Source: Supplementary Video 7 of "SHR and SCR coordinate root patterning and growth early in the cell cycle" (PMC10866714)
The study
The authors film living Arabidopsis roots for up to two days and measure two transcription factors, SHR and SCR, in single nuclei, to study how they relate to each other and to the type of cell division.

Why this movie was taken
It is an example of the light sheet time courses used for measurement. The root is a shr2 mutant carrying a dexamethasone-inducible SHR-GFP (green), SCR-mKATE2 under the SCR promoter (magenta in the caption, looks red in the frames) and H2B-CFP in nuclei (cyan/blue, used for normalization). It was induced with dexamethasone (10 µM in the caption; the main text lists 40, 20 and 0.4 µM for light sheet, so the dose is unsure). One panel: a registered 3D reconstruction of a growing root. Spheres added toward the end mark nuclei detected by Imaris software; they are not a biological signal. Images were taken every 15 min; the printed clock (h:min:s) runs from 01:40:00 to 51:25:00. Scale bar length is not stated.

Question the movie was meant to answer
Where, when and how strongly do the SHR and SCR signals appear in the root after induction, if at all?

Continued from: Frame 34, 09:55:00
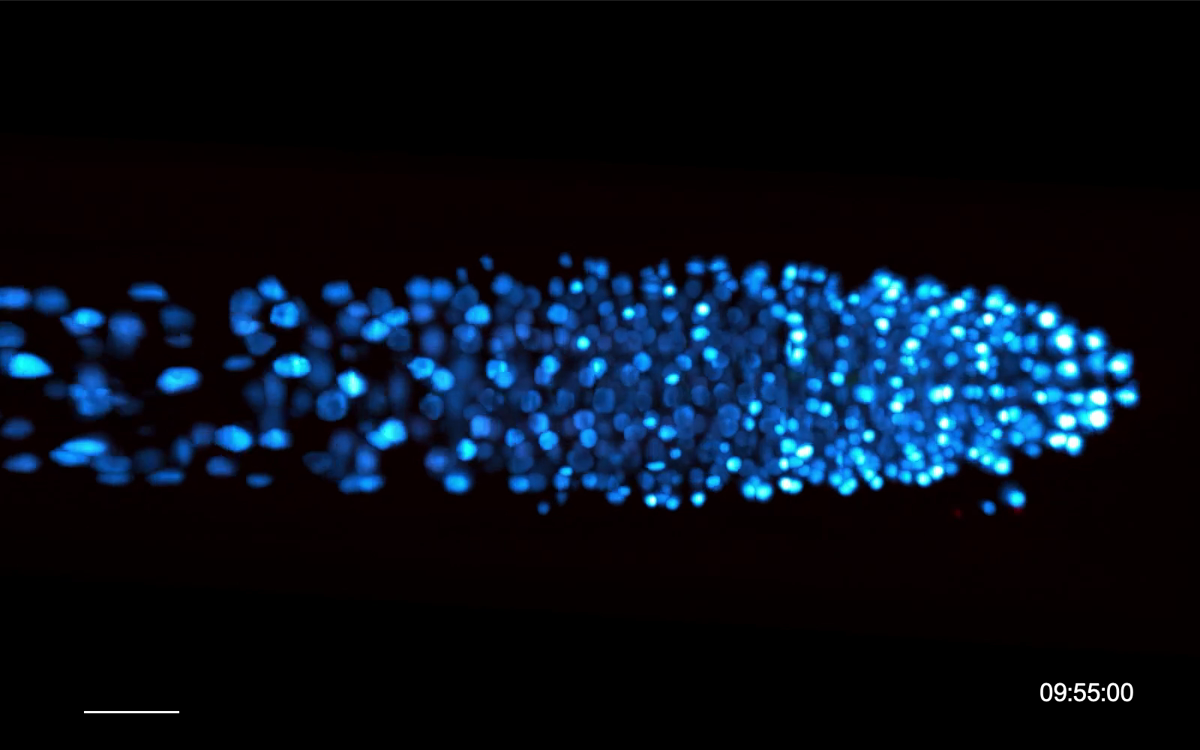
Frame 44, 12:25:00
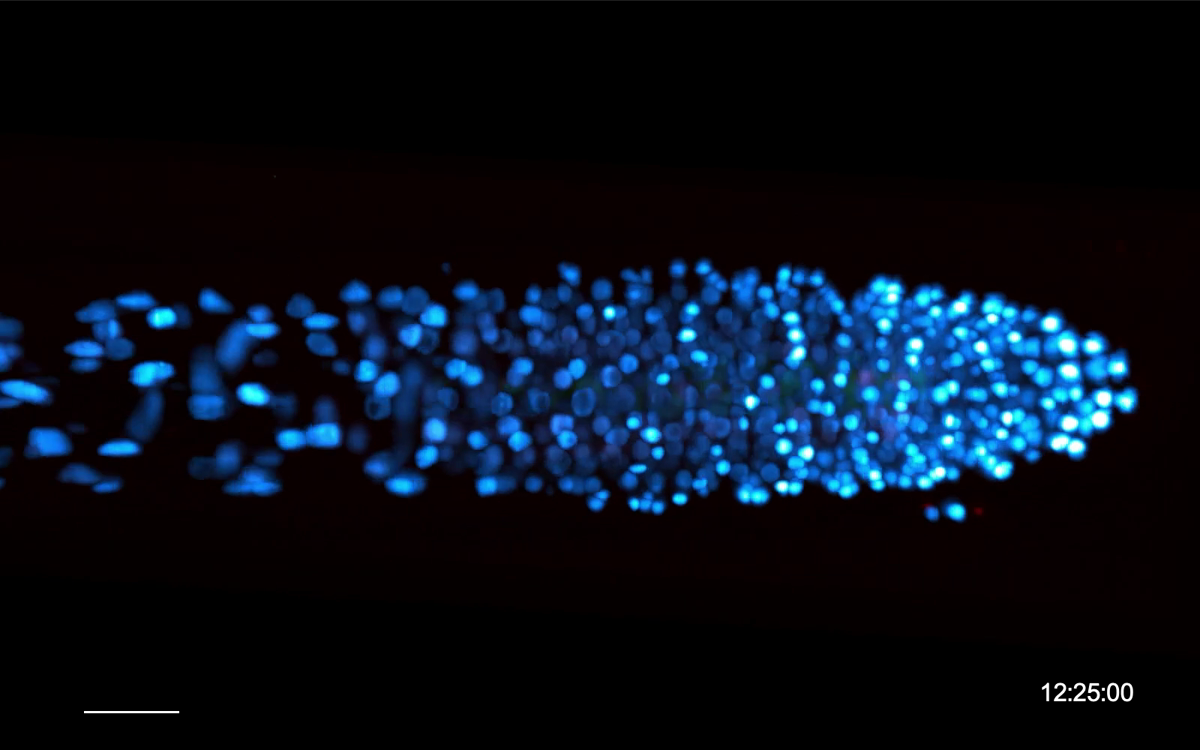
The induced root now shows both restored proteins in this view. SHR-GFP rises above the flanks as a faint band along the meristem stele, measurable from about 10 h 40 min. SCR-mKATE2 begins to rise near the stem cell niche at about the same time, and by 12 h 25 min it marks a few separate nuclei there. Unlike the specks beside the shed cap cells, these signals lie inside the meristem and persist.

Their joint appearance is misleading. Median sections of the same image series show SHR-GFP in the stele from about 7 h on this clock, whereas SCR rises in ground tissue and niche nuclei only at about 12 to 13 h. SHR therefore leads SCR by roughly five hours, as expected if SHR switches SCR on, and much of the apparent SHR lag comes from bright H2B-CFP lying over the stele. Transcription, translation and slow mKATE2 maturation probably account for part of the SCR delay.

Growth continues: elongating-region nuclei travel far shootward while mid-meristem nuclei barely move. One nucleus loses its dark centre and turns blocky as it is carried along, probably through turning or reshaping.

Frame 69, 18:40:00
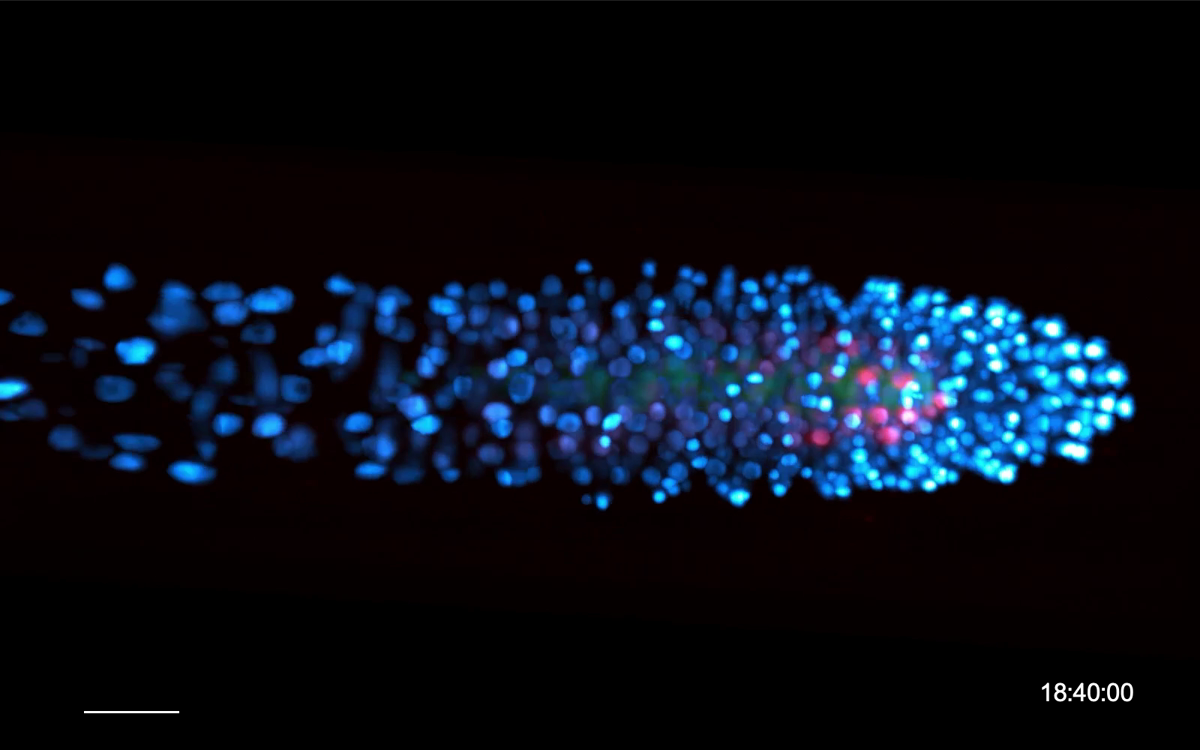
The induced root has now clearly switched SCR on. Between 12 h 25 min and 18 h 40 min the few weak SCR-mKATE2 nuclei near the stem cell niche become bright, evident by about 14 h 25 min, and then form a larger cluster whose strong signal spreads along both flanks. Weaker SCR marks two rows of nuclei farther shootward, on either side of the stele, where the single ground tissue layer should lie.

SHR-GFP also strengthens steadily, as a diffuse band along the stele between those rows, although overlying H2B-CFP makes it look weaker than it is. This arrangement fits SHR made in the stele and moving outward to activate SCR, although movement itself is not visible, and GFP in the SCR-positive nuclei is hard to judge beneath CFP and mKATE2. The steep rise in SCR is compatible with SHR-SCR positive feedback, but accumulation of a stable protein could look similar. The stronger response near the niche probably reflects local differences in SHR supply or competence.

Elongation continues to carry nuclei shootward; no formative division can be resolved in this view.

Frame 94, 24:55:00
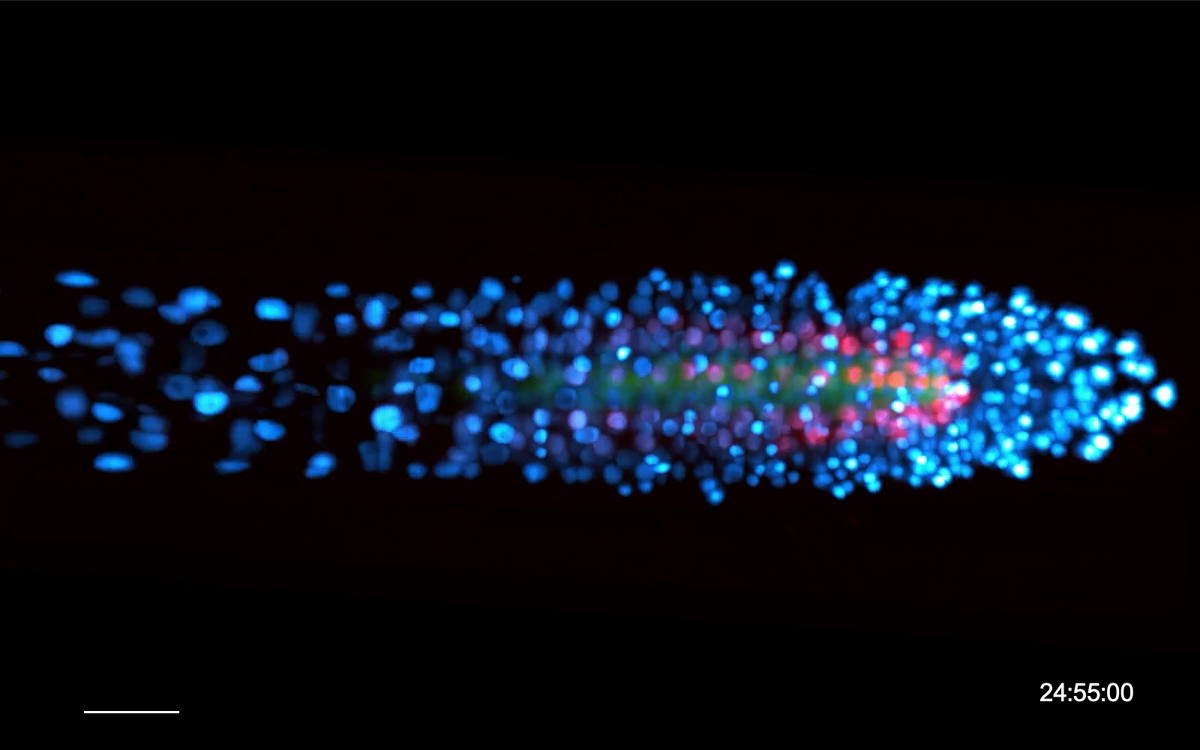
The induced root is extending and strengthening its SCR response, above all around the stem cell niche. The cluster of SCR-mKATE2-positive nuclei becomes a brighter dome by about 23 h, with arms reaching shootward along both flanks of the stele, while those farther from the tip stay weak. SHR-GFP along the stele roughly doubles. The continued rise fits SHR supply plus SHR-SCR feedback, although accumulating stable protein remains an alternative. The gradient may mean that young cells respond best, while older ones leave the meristem before accumulating much SCR.

Some nuclei near the niche show both signals, which could be SHR retained with SCR, or ground tissue nuclei overlying the stele's GFP in this projection. No ground tissue file visibly doubles here, but median sections of the same image series show the first SCR-positive ground tissue nuclei lying side by side across the root axis from about 22 to 23 h on this clock. Formative division has therefore begun, hidden by overlap in this view.

Elongating cells pass shootward without detectable SCR, and after about 22 h they advance roughly a third more slowly than before, although meristem nuclei move as usual. Cap nuclei spread apart and one separates at the tip, probably as outer cap cells loosen.

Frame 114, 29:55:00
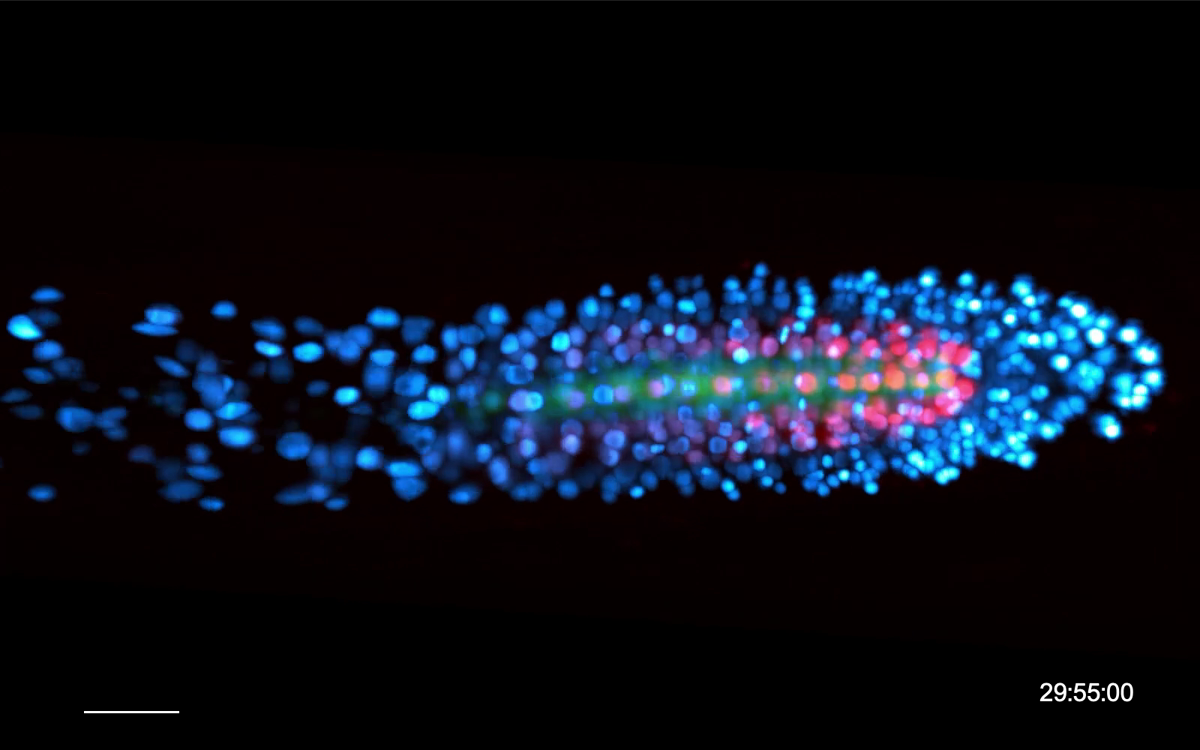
The induced root is now consolidating SCR in its ground tissue rather than switching it on anew. The dome at the stem cell niche brightens modestly and hardly advances tipward, while SCR-mKATE2 strengthens in nuclei behind it along both flanks. A regular file of SCR-positive nuclei also becomes clearer over the stele, probably the near side of the same ground tissue sleeve, which would explain the orange overlap without requiring SHR in those nuclei. SHR-GFP rises by roughly half along the stele, consistent with continued supply.

Median sections of the same image series show many SCR-positive ground tissue nuclei dividing into side-by-side pairs during this interval, so the restored circuit is accompanied by formative divisions that this projection does not resolve. Other cells divide along their files: outside one SCR-positive flank, a nucleus condenses at 28 h 10 min, separates along the root axis at 28 h 25 min and forms two daughters by 28 h 40 min. Just outside the dome, an SCR-negative nucleus instead divides across the axis at about 25 h 25 min, probably adding a cap or epidermal layer.

Cell expansion keeps carrying nuclei shootward, some with a faint SCR tint, probably accumulated in the meristem. All nuclei leap together after 26 h 25 min by about six normal steps, so unrecorded time is likelier than a growth burst. The cap tip becomes blunter as its outer nuclei spread and one separates at the side, consistent with loosening.

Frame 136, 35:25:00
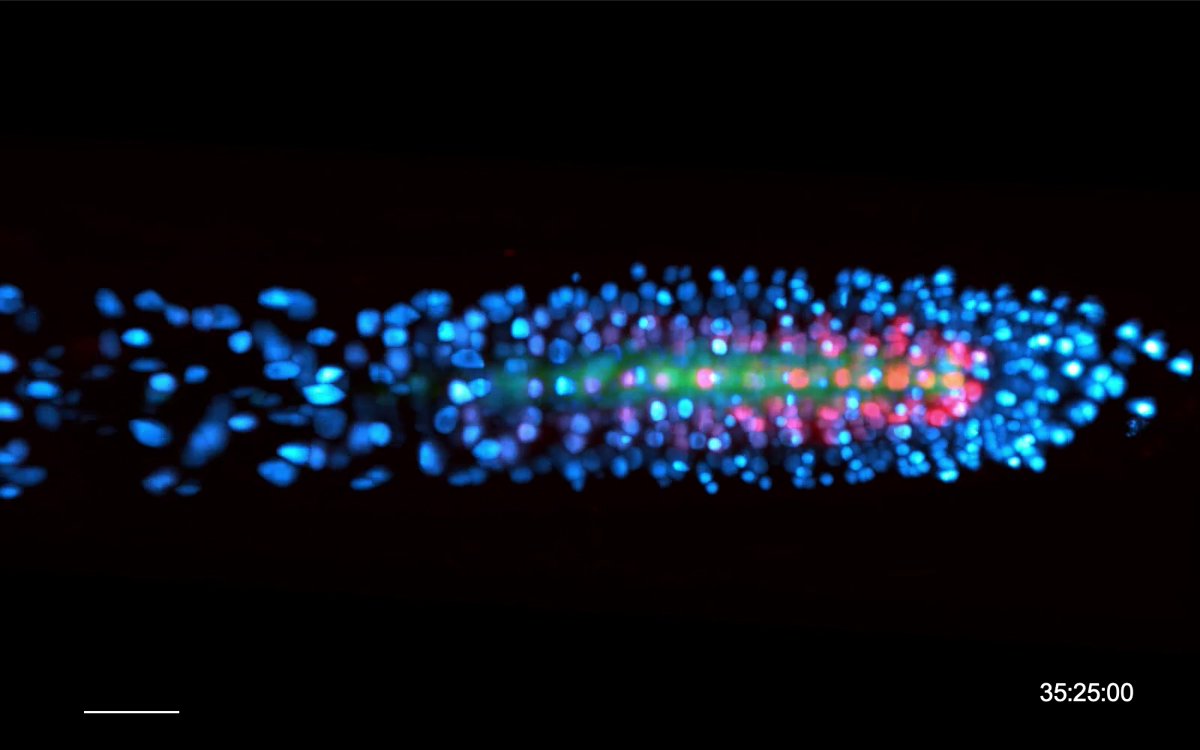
The induced root now raises SHR and fills in SCR farther from the tip, while the niche has stopped gaining SCR. SHR-GFP brightens along the stele by roughly a third, most clearly in the middle of the meristem. SCR-mKATE2 around the stem cell niche levels off and slips slightly, whereas strong SCR spreads along the flanks and over the stele farther shootward, where the bright area about doubles. Niche cells are therefore probably near a balance between SCR synthesis and loss, while older ground tissue cells still accumulate it, although saturation of the brightest pixels could blunt late gains. SHR's diffuse band still cannot give its level in single SCR-positive nuclei. The flanks are too crowded here to show ground tissue layers, though median sections of the same image series show paired SCR-positive nuclei on both sides of the stele.

Cell expansion continues to carry nuclei shootward, still more slowly than on the first day. A few in the elongating region look faintly SCR-tinted, supporting carry-over of protein made in the meristem, though local synthesis is possible.

The root cap loosens further: its compact outer arc of nuclei breaks up, and several move beyond the tip after about 32 h 30 min, probably as outer cells are shed. Speckled H2B-CFP beside one may be a disintegrating nucleus, but cell death is unconfirmed.

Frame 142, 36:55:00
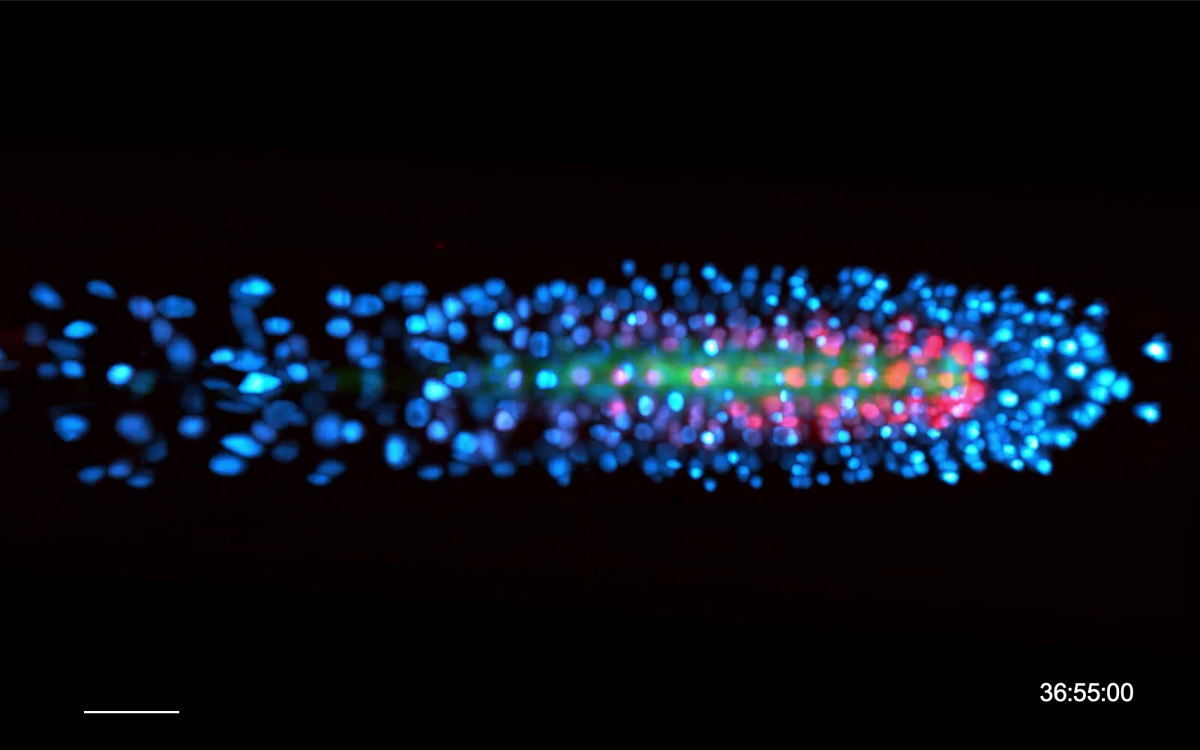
The root is holding its SHR-SCR response while continuing to grow and divide. SCR-mKATE2 around the stem cell niche and SHR-GFP along the meristem stele change by no more than about a tenth over 90 min, fitting protein synthesis roughly balanced by loss. Tinted nuclei keep faint SCR as elongation carries them shootward, and a weak SHR-GFP patch in the stele travels with them. Both probably reflect carry-over from the meristem, though local synthesis is possible.

Two mitoses can be followed. Near the niche, at the outer edge of one SCR-positive flank, a single H2B-CFP bar at 36 h 10 min becomes a pair by 36 h 25 min and two rounded daughters by 36 h 40 min, spaced along the root axis. On the opposite flank, farther shootward, a large nucleus in the SCR-tinted row condenses into a bar at 35 h 55 min and separates along the axis by 36 h 10 min. Both divisions lengthen files rather than split a layer, so cells in or beside the responding tissue still divide proliferatively; their exact layers are uncertain.

Two overlapping bright nuclei in the elongating region draw apart, through unequal expansion or nuclear movement. At the cap, the speckled H2B-CFP disappears and the outermost nucleus is lost at the edge of view, consistent with continued shedding.

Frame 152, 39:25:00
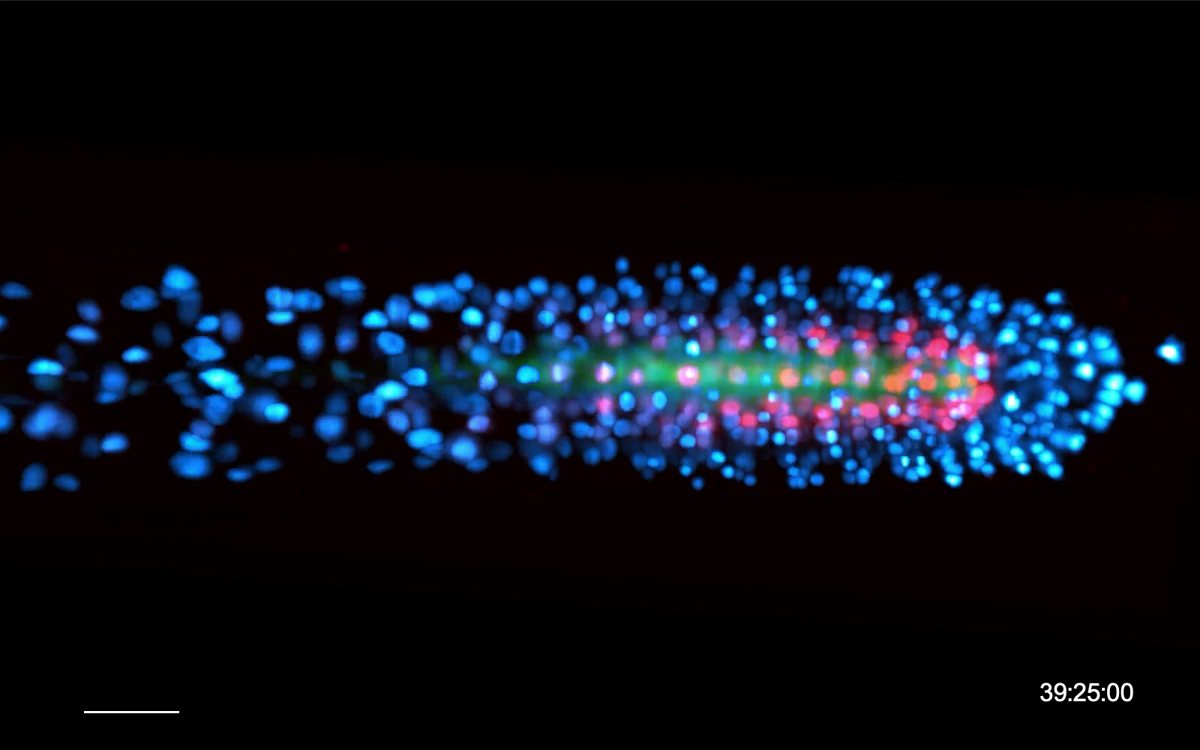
The root holds its SHR-SCR response while growth carries part of it shootward. SHR-GFP along the meristem stele stays level, so supply probably matches loss. SCR-mKATE2 around the stem cell niche slips a little further, while it keeps spreading modestly along the shootward flanks. In the regular file of SCR-positive nuclei over the stele, those nearest the niche barely shift, but the upper ones move progressively farther and keep their SCR. This directly supports carry-over from the meristem, though local synthesis could still contribute. The SHR patch in the elongating stele fades as it travels, probably through dilution, turnover or both.

This projection still resolves no formative division, but median sections of the same image series show its outcome: beside the stele, paired ground tissue nuclei increasingly differ, with SCR stronger in the inner one. That fits an inner endodermis keeping SCR and an outer cortex losing it.

In the elongating region, a small nucleus catches up with a bright lens-shaped one, overlaps it and emerges to its side. Because walls bind neighbouring plant cells together, nuclear movement within a cell is more likely than cells sliding past each other, though differing depths could contribute.

Outer cap nuclei move tipward; one detached nucleus disappears and another drifts farther off, consistent with shedding.

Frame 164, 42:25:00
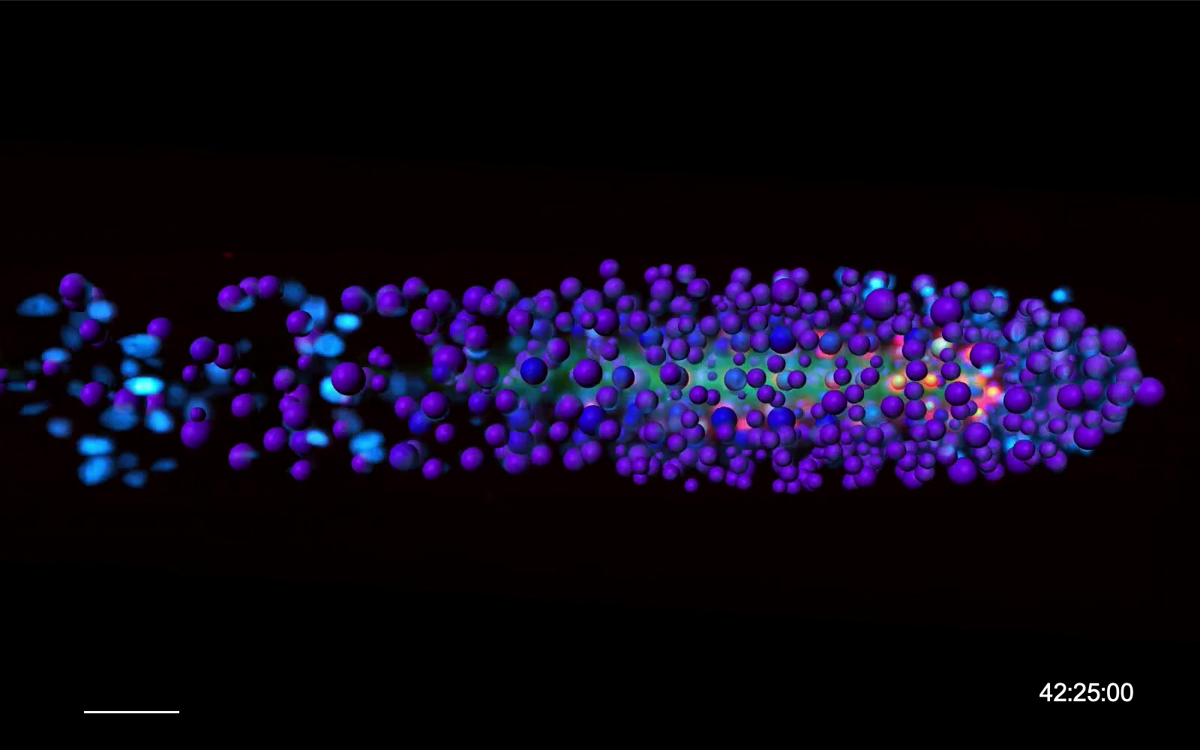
The root most likely maintains its SHR-SCR response while growth continues, but levels can no longer be compared with earlier, because the detection spheres cover most nuclei from 40 h 10 min. SCR-mKATE2 still shows between them around the stem cell niche and SHR-GFP still fills the meristem stele. The abrupt loss of the flanking SCR files comes from this overlay, not from protein turnover.

Cell expansion keeps carrying elongating-region nuclei far shootward, while most positions near the niche hardly shift. A red speck just outside that region travels shootward too, with its half-hourly steps lengthening along the way. It probably rides on the surface of the elongating root, and its position argues against SCR.

The detached cap nucleus disappears by 42 h 25 min, and the outermost nucleus of the cap moves tipward, consistent with continued shedding. Some nuclei in the elongating region lack spheres, so changing sphere numbers cannot be read as division or death. No formative division can be resolved in this view.

